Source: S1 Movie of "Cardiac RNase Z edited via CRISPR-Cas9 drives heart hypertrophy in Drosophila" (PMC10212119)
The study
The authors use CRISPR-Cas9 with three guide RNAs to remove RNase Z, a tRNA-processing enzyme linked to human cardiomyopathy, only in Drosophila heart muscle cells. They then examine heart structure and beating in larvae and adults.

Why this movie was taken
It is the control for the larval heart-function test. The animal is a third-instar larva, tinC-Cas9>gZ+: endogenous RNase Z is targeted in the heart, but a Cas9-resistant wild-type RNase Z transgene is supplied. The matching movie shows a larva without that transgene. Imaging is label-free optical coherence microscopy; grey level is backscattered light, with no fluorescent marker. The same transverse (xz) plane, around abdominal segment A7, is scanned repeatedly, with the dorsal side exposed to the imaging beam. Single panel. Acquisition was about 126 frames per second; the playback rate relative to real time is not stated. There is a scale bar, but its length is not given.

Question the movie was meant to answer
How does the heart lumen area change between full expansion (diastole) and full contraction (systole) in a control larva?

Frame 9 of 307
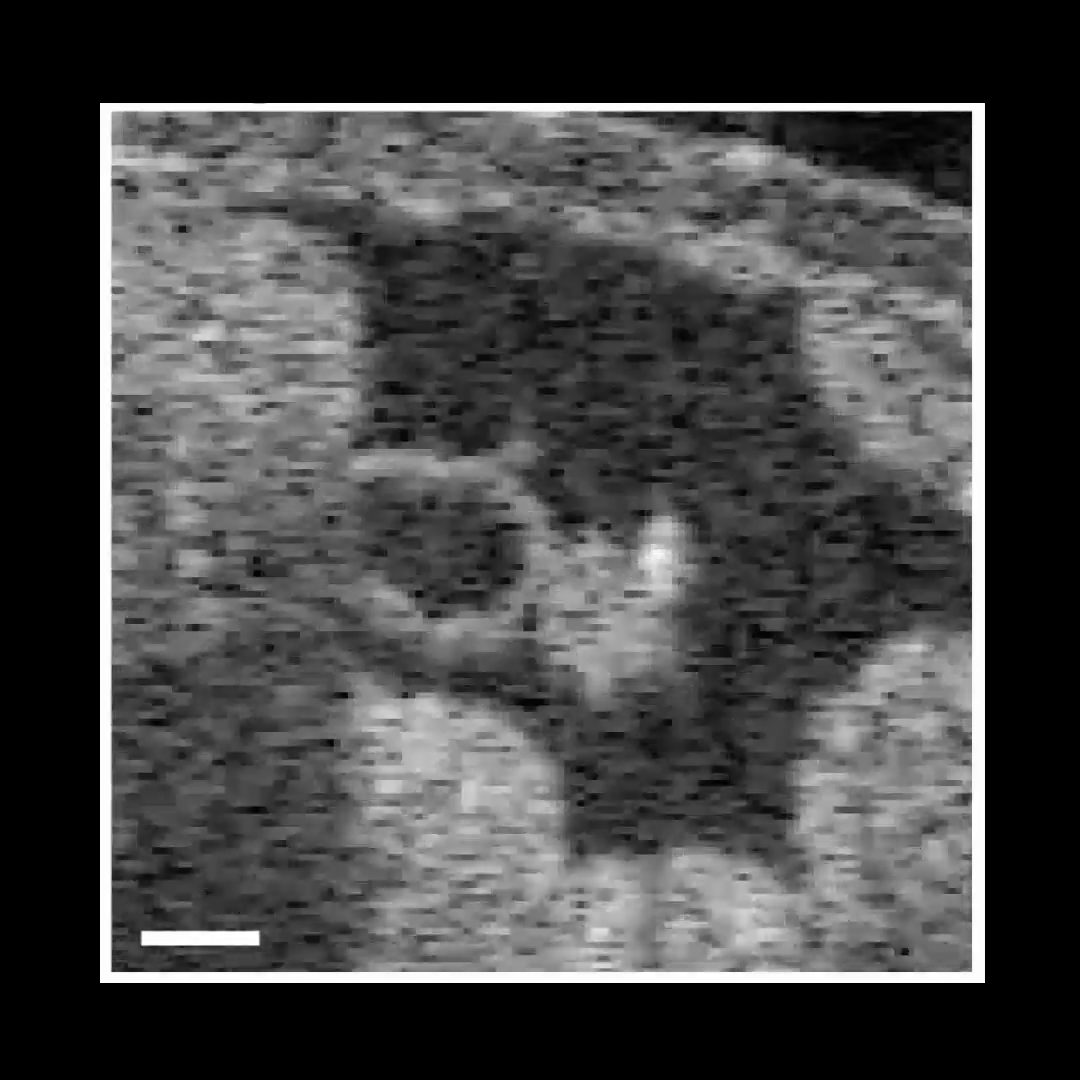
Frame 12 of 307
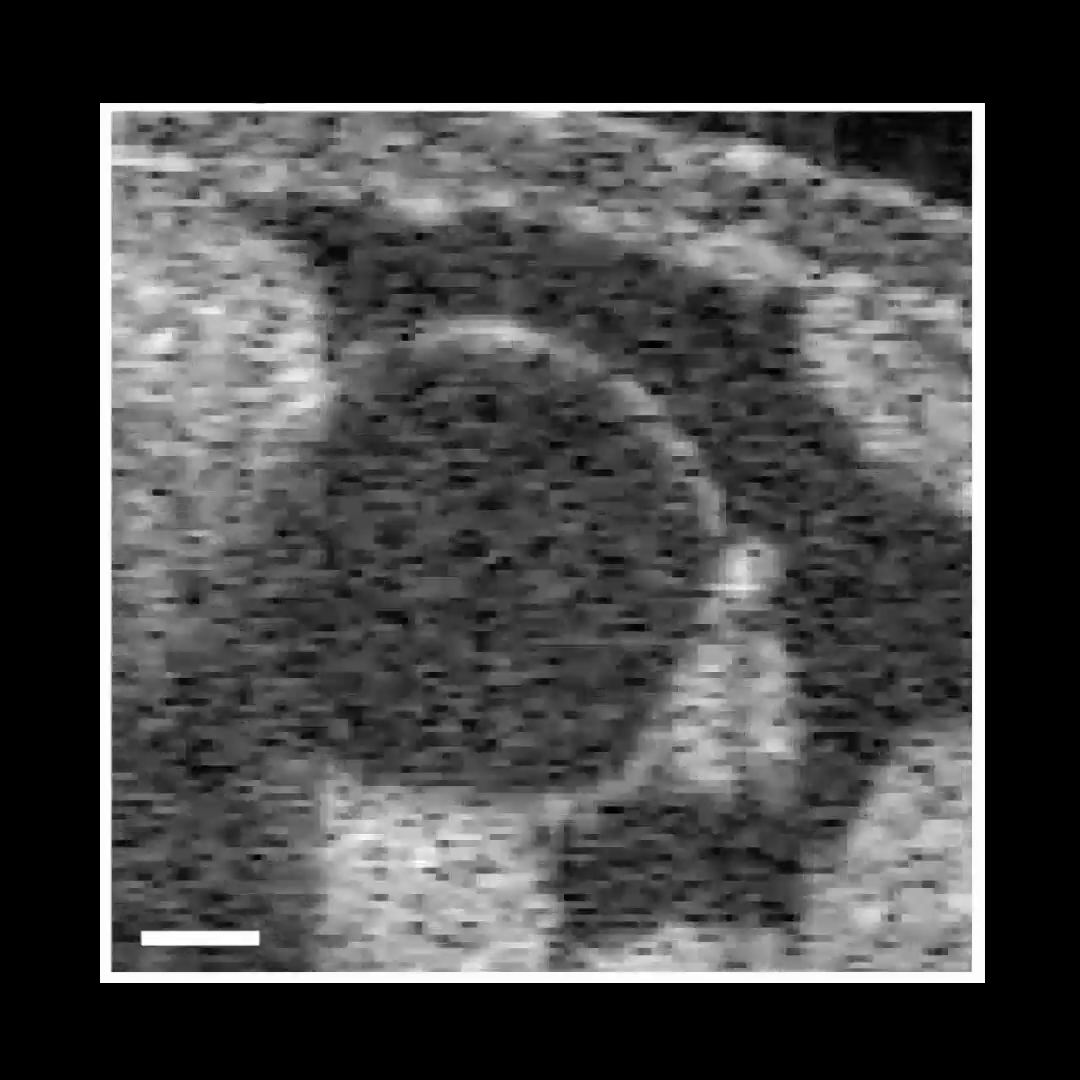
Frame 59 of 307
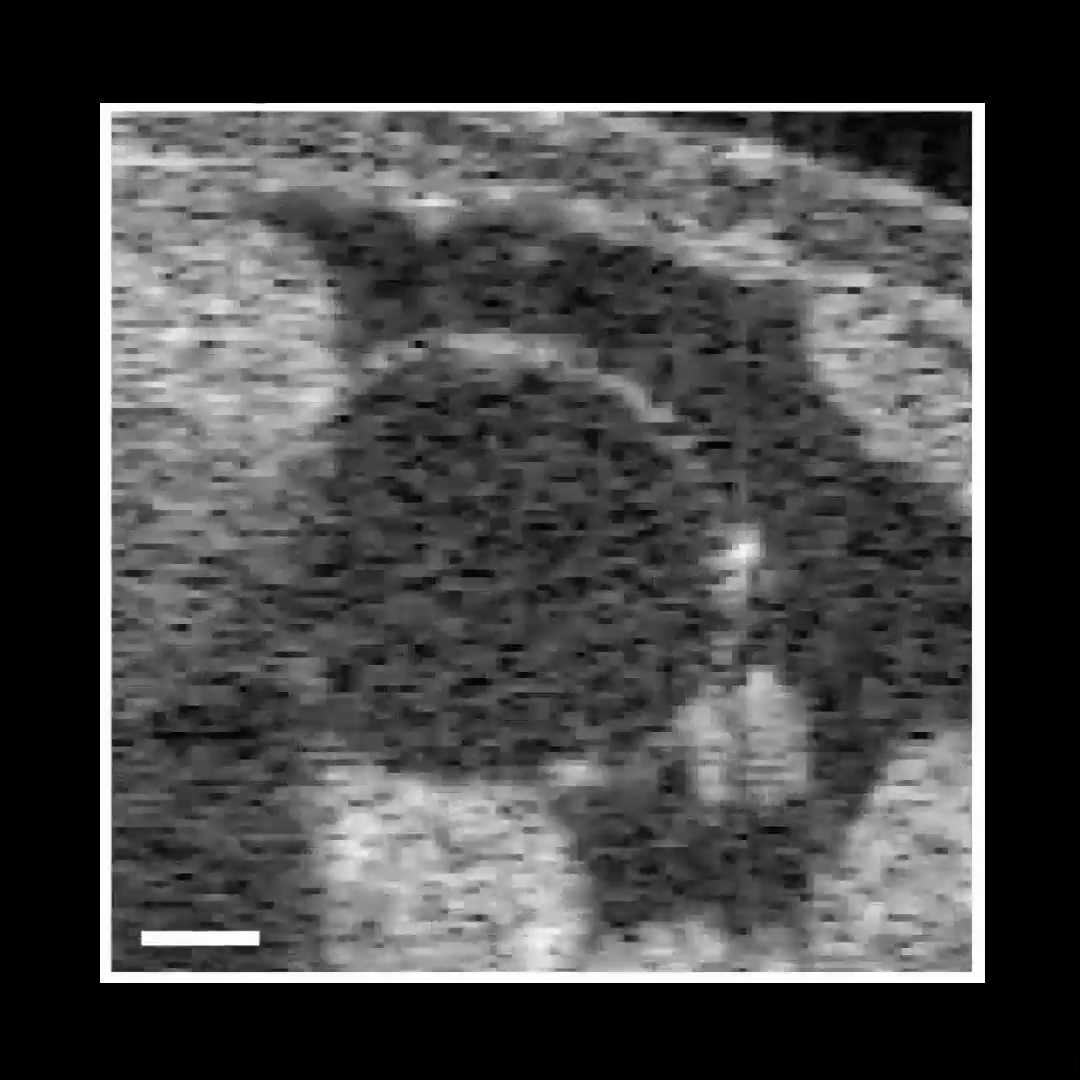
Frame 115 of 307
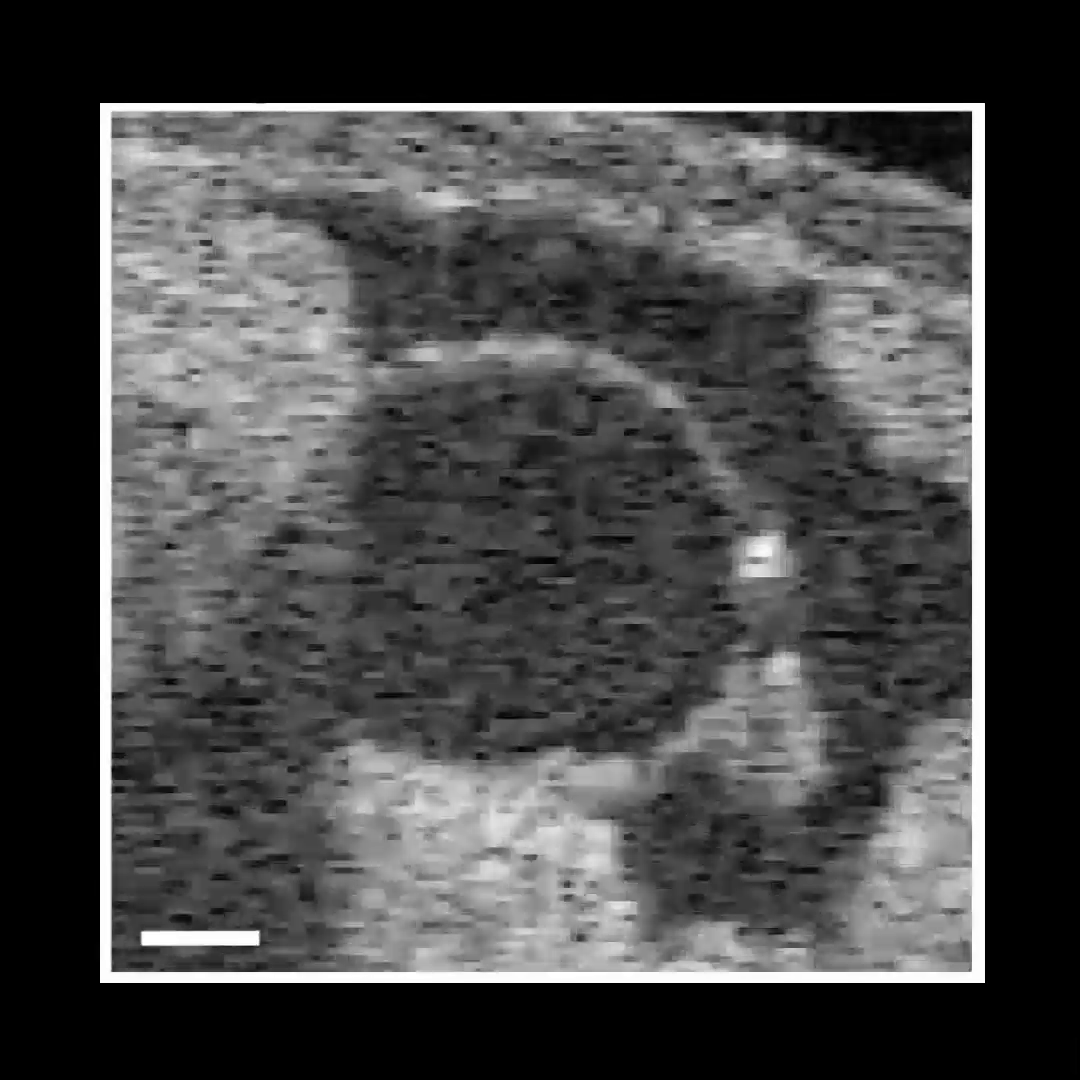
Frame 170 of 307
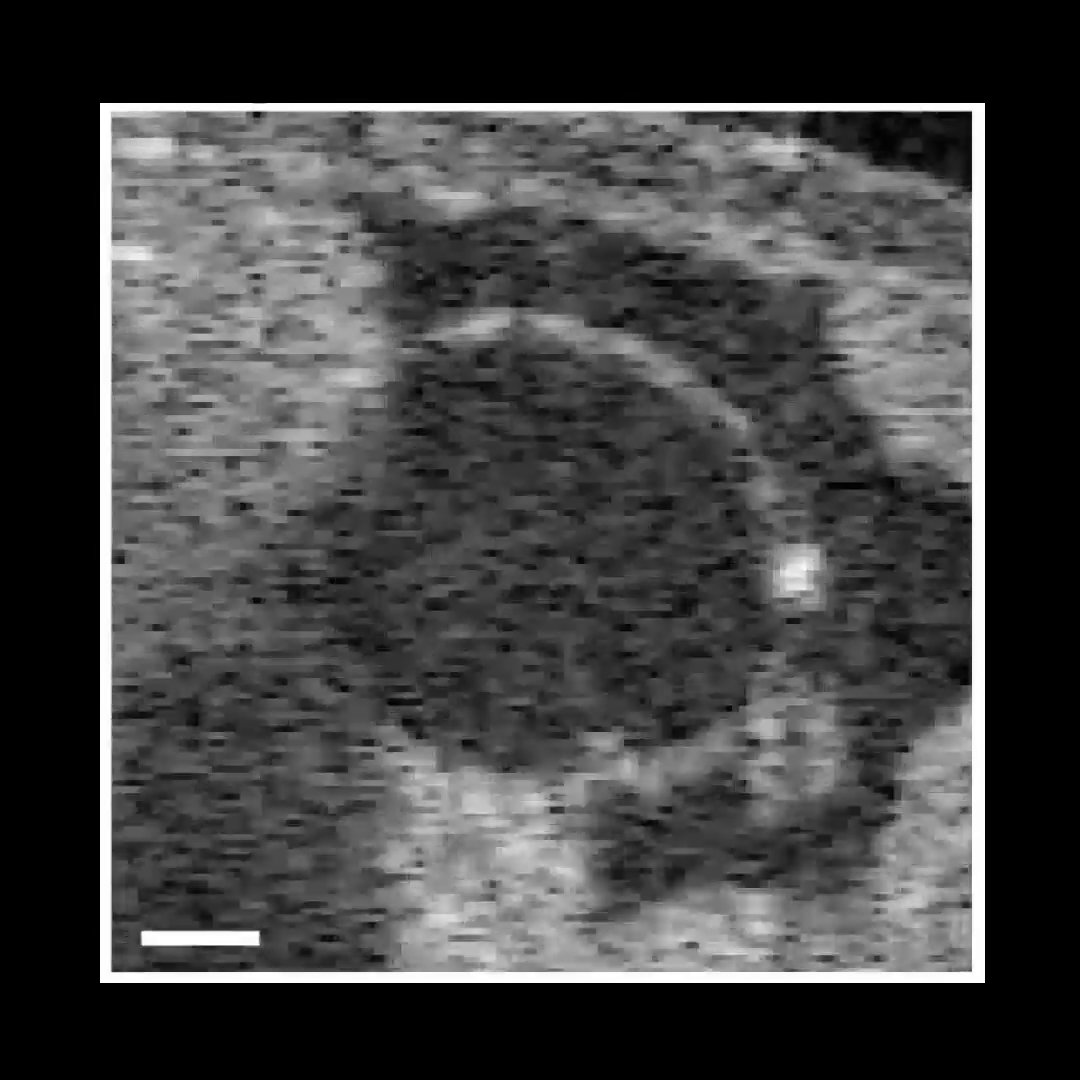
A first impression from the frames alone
The contracted ring turns into a slit of constant tilt before the heart reopens, so closing and opening follow different shapes. The cardiomyocytes first close a round tube to a thick ring (frames 6, 62, 97, 175, 210, 254). The tube then becomes an oblique slit or lens (frames 44, 88, 123, 167, 202, 280) and springs wide from that shape without visibly passing back through a small ring. The slit points the same way each time, one end at the bright lateral structure and the other at the lateral fat body, where both walls run on as separate limbs (clearest in frames 88 and 167). Simple hoop contraction should keep the ring round. Opposed lateral pulls from alary muscle or matrix, taking over while muscle force is still high or just falling, would explain a fixed axis. A valve, ostial lips or neighbouring heart sliding into the plane as the heart shortens lengthwise would look similar. If it is local, the lumen reaches its minimum as a slit, so a ring-based systolic area overestimates what remains.

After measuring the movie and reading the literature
Larval heart flattens sideways just before it refills
In one control fly larva the heart tube closes to a small round ring and then, in 20 of 25 measured beats, looks clearly slit-shaped in its last closed frame before it springs open; whether the tube itself flattens or another part of it moves into view is untested.

What cannot be tested comes first. This is one larva in one fixed plane, with no muscle, matrix or ostium labelled. Whether the tube itself flattens, or a differently shaped part slides into view, cannot be settled here.

The shape sequence is real. The heart closes as a small ring, becomes a tilted slit for one or two frames and springs open. It is seen frame by frame in two beats, in a montage of beat ends and in a 19-beat average, with no duplicated frames. In 25 measured beats the slit was clear (axis ratio 0.45 or less) in 20. Of the five others, two are early beats that were truly less flat, and two are segmentation failures. Median lumen area at the last closed frame was 0.64 of the ring value and fell in 24 of 25 beats, or 22 of 23 without the failures. Tilt was nearly constant. Area did not fall at first: it was level from phase -3 to -2 while the shape was already changing. Reopening takes one or two frames, so its path is poorly sampled.

In 19 selected beats the ring's median outline lengthened from 155 to 186 pixels one frame before the end, with almost no change in enclosed area, and was 183 at the end with less area. The left edge moved out; the right stayed. At the last frame the spread overlaps that of the ring, and open limbs at the left could inflate it. Stretching by lateral connections fits, and surrounding fat and body wall do not shift in the plane. So does a new section: my texture test for sliding failed its control. I put local flattening at about 45%, sliding at 33% and an ostial inflow region at 17%. Alary pulling or passive suspension is inference only.

The knockout larva showed no slit in 22 systoles, nor did 16 frames of the control adult. These are unmatched in plane and contraction, so they say nothing firm about RNase Z, but neither do they support a general rule.

The source paper reports areas only. Its Fig 3 control systole is a compact oval; Fig 2 and supplements have no motion data. The nearest paper opened, PMC4565115, measured horizontal and vertical diameters of the larval heart separately; what is left as new is the ordered ring-then-slit change. One relevant paper was unavailable. In this larva an area read at the ring would be about 1.5 times the slit minimum, but I cannot say which frame the authors traced.

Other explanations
1. Another level slides into the plane as the heart shifts lengthwise (about 33%). For: a new section also changes perimeter; slit strength differs in the earliest beats, when neighbouring tissue also looks different; separate limbs appear. Against, weakly: pericardial complex NCC 0.91-0.92 between neighbouring frames with 0-2 px median shift per step. The test failed its control: known drift gives 0.74-0.89, and -3 to 0 gives 0.85, so it does not exclude sliding.

2. Ostial inflow region changing shape just before filling (about 17%; overlaps with both the above). For: two left limbs with an apparently open end (e.g. 168), timing, and ostia as the inflow route (PMC11925464). Against: left end lies by/under bright fat with poor contrast; no ostial label.

3. Scan, compression, duplicate or segmentation artefact (about 2%). Against: visible without segmentation, recurring, no duplicates, body wall and right fat stationary (NCC 0.94-1.00).

4. Reversed or aliased playback (about 3%). Playback sampling is unknown; at 126 frames/s the 11.25-frame period would be about 11 Hz, so frames were probably dropped (inference). Direction was not proved.

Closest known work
Nearest opened: PMC4565115, larval A7 OCM measuring horizontal and vertical diameters and shortening separately at diastole and systole. Same: same stage, segment, method, and direction-dependent shortening. Left as new: ordered ring-then-slit change with constant tilt in one larva; I did not see its S2 Fig (diastole and systole stills), which could show non-round systole.
PMC10822924 (opened): alary review; suspension and elastic stretch in systole; no such sequence in passages read. PMC3708815 (opened): matrix joins alary muscles to heart, its loss collapses the heart; no normal shape cycle in passages read. PMC10710430 (opened): OCM segmentation dataset with A7 larvae, where this could be tested; areas, not this shape. PMC11925464 (opened): larval ostia and valve motion. PMC3097462: not available, unchecked.

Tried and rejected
Single-seed watershed failed on several ring frames; a multi-seed version returned nothing; the cropped version worked, contours inspected, with poor ones remaining (e.g. 100, 111, 266, 281). Texture correlation as a test of through-plane motion failed its drift control. Diastolic arc fit hit its search limit, so no fractional shortening is given. Real-time heart rate not calculated because playback sampling is unknown. The earlier wording 'further hoop contraction cannot do this' and 'shown not to be hoop shortening' is withdrawn: it assumes an unchanged section and rests on medians from 19 selected beats.

